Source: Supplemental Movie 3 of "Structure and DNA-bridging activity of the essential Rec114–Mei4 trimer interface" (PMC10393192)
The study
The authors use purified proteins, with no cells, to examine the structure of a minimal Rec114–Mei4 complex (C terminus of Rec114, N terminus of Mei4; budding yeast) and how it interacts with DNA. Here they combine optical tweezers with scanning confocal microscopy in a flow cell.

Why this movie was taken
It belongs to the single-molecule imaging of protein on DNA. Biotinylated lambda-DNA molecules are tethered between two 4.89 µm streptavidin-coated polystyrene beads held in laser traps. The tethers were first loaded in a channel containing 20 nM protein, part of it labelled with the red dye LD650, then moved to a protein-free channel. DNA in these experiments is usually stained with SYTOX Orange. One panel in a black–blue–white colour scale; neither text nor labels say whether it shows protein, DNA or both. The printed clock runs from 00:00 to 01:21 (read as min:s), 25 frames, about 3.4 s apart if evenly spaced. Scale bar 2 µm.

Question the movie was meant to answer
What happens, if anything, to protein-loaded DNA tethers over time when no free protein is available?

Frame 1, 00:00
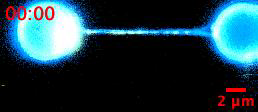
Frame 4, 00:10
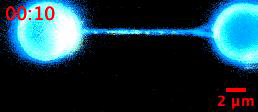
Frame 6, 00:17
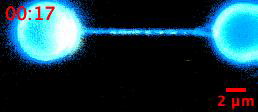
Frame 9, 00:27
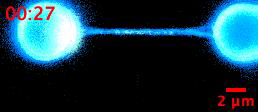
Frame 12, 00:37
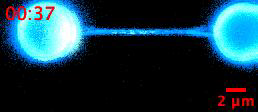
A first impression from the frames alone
DNA molecules stay joined after most of the bright component on them has faded. Frames: patches covering much of the span fade steeply in the first 40 s and only a few central spots remain at the end, yet the middle of the thread stays narrow and two arms still converge into it. Inference: if the patches include LD650 protein, holding the DNA together may need far less Rec114–Mei4 than was loaded, or a tightly bound or unlabelled fraction does the bridging while a looser excess leaves. Rec114–Mei4 may thus occupy DNA in two modes, fast-exchanging coating and long-lived bridges. Bleaching, stain loss and intertwined DNA remain alternatives.

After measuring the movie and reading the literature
DNA comes apart as the protein leaves
In one washed DNA bundle, the bundle opens from its ends as the DNA-bridging meiotic protein fades, and the part that still looks joined is where the last protein remains and where the DNAs may simply cross.

The key controls are missing: there is no protein-free crossed tether, no second wash-out movie, no dose series and no raw counts. What follows concerns one bundle.

Rec114-Mei4 can hold several DNA molecules side by side. The first reader saw bright patches fade in protein-free buffer while the thread stayed narrow, and proposed a loose coat plus a few long-lived bridges.

The overlay can be partly split: yellow is labelled protein, azure is DNA. The patches are protein. Their signal falls to about a quarter with a time constant of 24 s, 0.041 per s. DNA signal rises, so stain loss is not the cause. Bleaching probably contributes: the right bead loses 29% with a similar time constant. The paper puts bleaching of stable foci at about 0.01 per s, slower than the loss here, though under different exposure.

The DNA does not stay joined as described. The right fork moves about 1 µm inward and a gap between two arms deepens. The left end also widens, even after correcting for brighter DNA, but no gap is resolved there. The beads hold still.

The middle does stay narrow. The last clear protein is there, at x 124-156. The final image does not fit two straight uncrossed strands, but fits crossed strands (error 17.4) almost as well as a held segment (16.9). A single exponential is enough for the tether and its flanks, and ties with two exponentials in the centre; central and flank decay times do not clearly differ. Against this reading, the held segment fits slightly better and one late measure of central protein is flat, while another falls. Some protein-held DNA probably remains, which would be expected while labelled protein is still visible. No hidden bridge class is required, but none is excluded.

The paper reports the result. It gives 0.034 ± 0.014 per s for seven bridges and says tethers came apart as protein dissociated. Figure 5E shows this movie with channels split: arrowheads move inward, and a faint protein track persists between them in the last panel. The overlay therefore makes protein look more absent than it is. Figure S11 shows a one-exponential loss to almost zero and binding that begins at crossings. Two of the four other movies show the reverse process during loading; none is a wash-out.

The nearest two-class case opened is cohesin (PMC6881171), established with force and salt tests. For Rec114-Mei4 the idea is untested, and the main observation is already in print.

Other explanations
(1) Two binding modes, loose coat plus long-lived bridges: about 8%. For: central red outlasts the rest; centre alone ties between one and two exponentials; one late measure is flat. Against: one exponential suffices for tether and flanks, and central signal is still falling at the end (-0.23 ± 0.05 per s from frame 17).
(2) Unlabelled protein does the bridging: about 5% as main cause; not excludable here. Labelled and unlabelled protein should leave together (inference).
(3) Photobleaching as the main cause of fading: about 7%; a partial share is likely. The paper puts LD650 bleaching at about 0.01 per s in a kymograph (Fig. S12B), slower than 0.041 per s, but exposure differs from this movie. Right-bead red falls only 29%, but with tau 22.7 s, close to the tether's, so that drop could be bleaching or release; bead autofluorescence is also possible.
(4) Stain loss: against, DNA signal rises 19-36% depending on window.
(5) Trap drift: against, gap stable within 2 px. Focus change not tested.
(6) Crossing or intertwining with no bridge left in the late middle: about 30%; overlaps with the best reading and not separable from a weakly held segment.

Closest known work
Nearest: PMC10393192 (opened; source): same movie, same fading, tethers opening as protein leaves. Nothing is left as new except the added detail that in this bundle the late middle is compatible with crossed DNAs, which is an untested geometry fit. PMC9882322 (not opened; its preprint). PMC6881171 (opened): cohesin makes 'permanent' and 'reversible' DNA bridges in tweezers, tested in protein-free buffer with force and salt; same kind of two-class idea, different protein, and those tests are missing here. PMC13168374 (not opened; abstract): ComEA switches between bridging and non-bridging oligomers.

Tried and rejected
Per-column two-Gaussian separation had a floor of about 2-2.7 px and was unstable early; replaced by a global clipped model. Early epochs do not separate the geometries (RMSE about 16 for all) and early kinks hit the fit bound, so they are not used. Held-segment kinks do not shrink steadily (left 109 to 121, right 163 throughout late epochs), so the earlier statement that the fitted joined segment keeps shortening is dropped. Movie 1 frame 1 as a protein-free control: already joined, but with red 7-15 against background 0.1, so low-protein only. Movie 4 single tether gives a width reference only and carries some red. Fig. 5E was judged by eye.

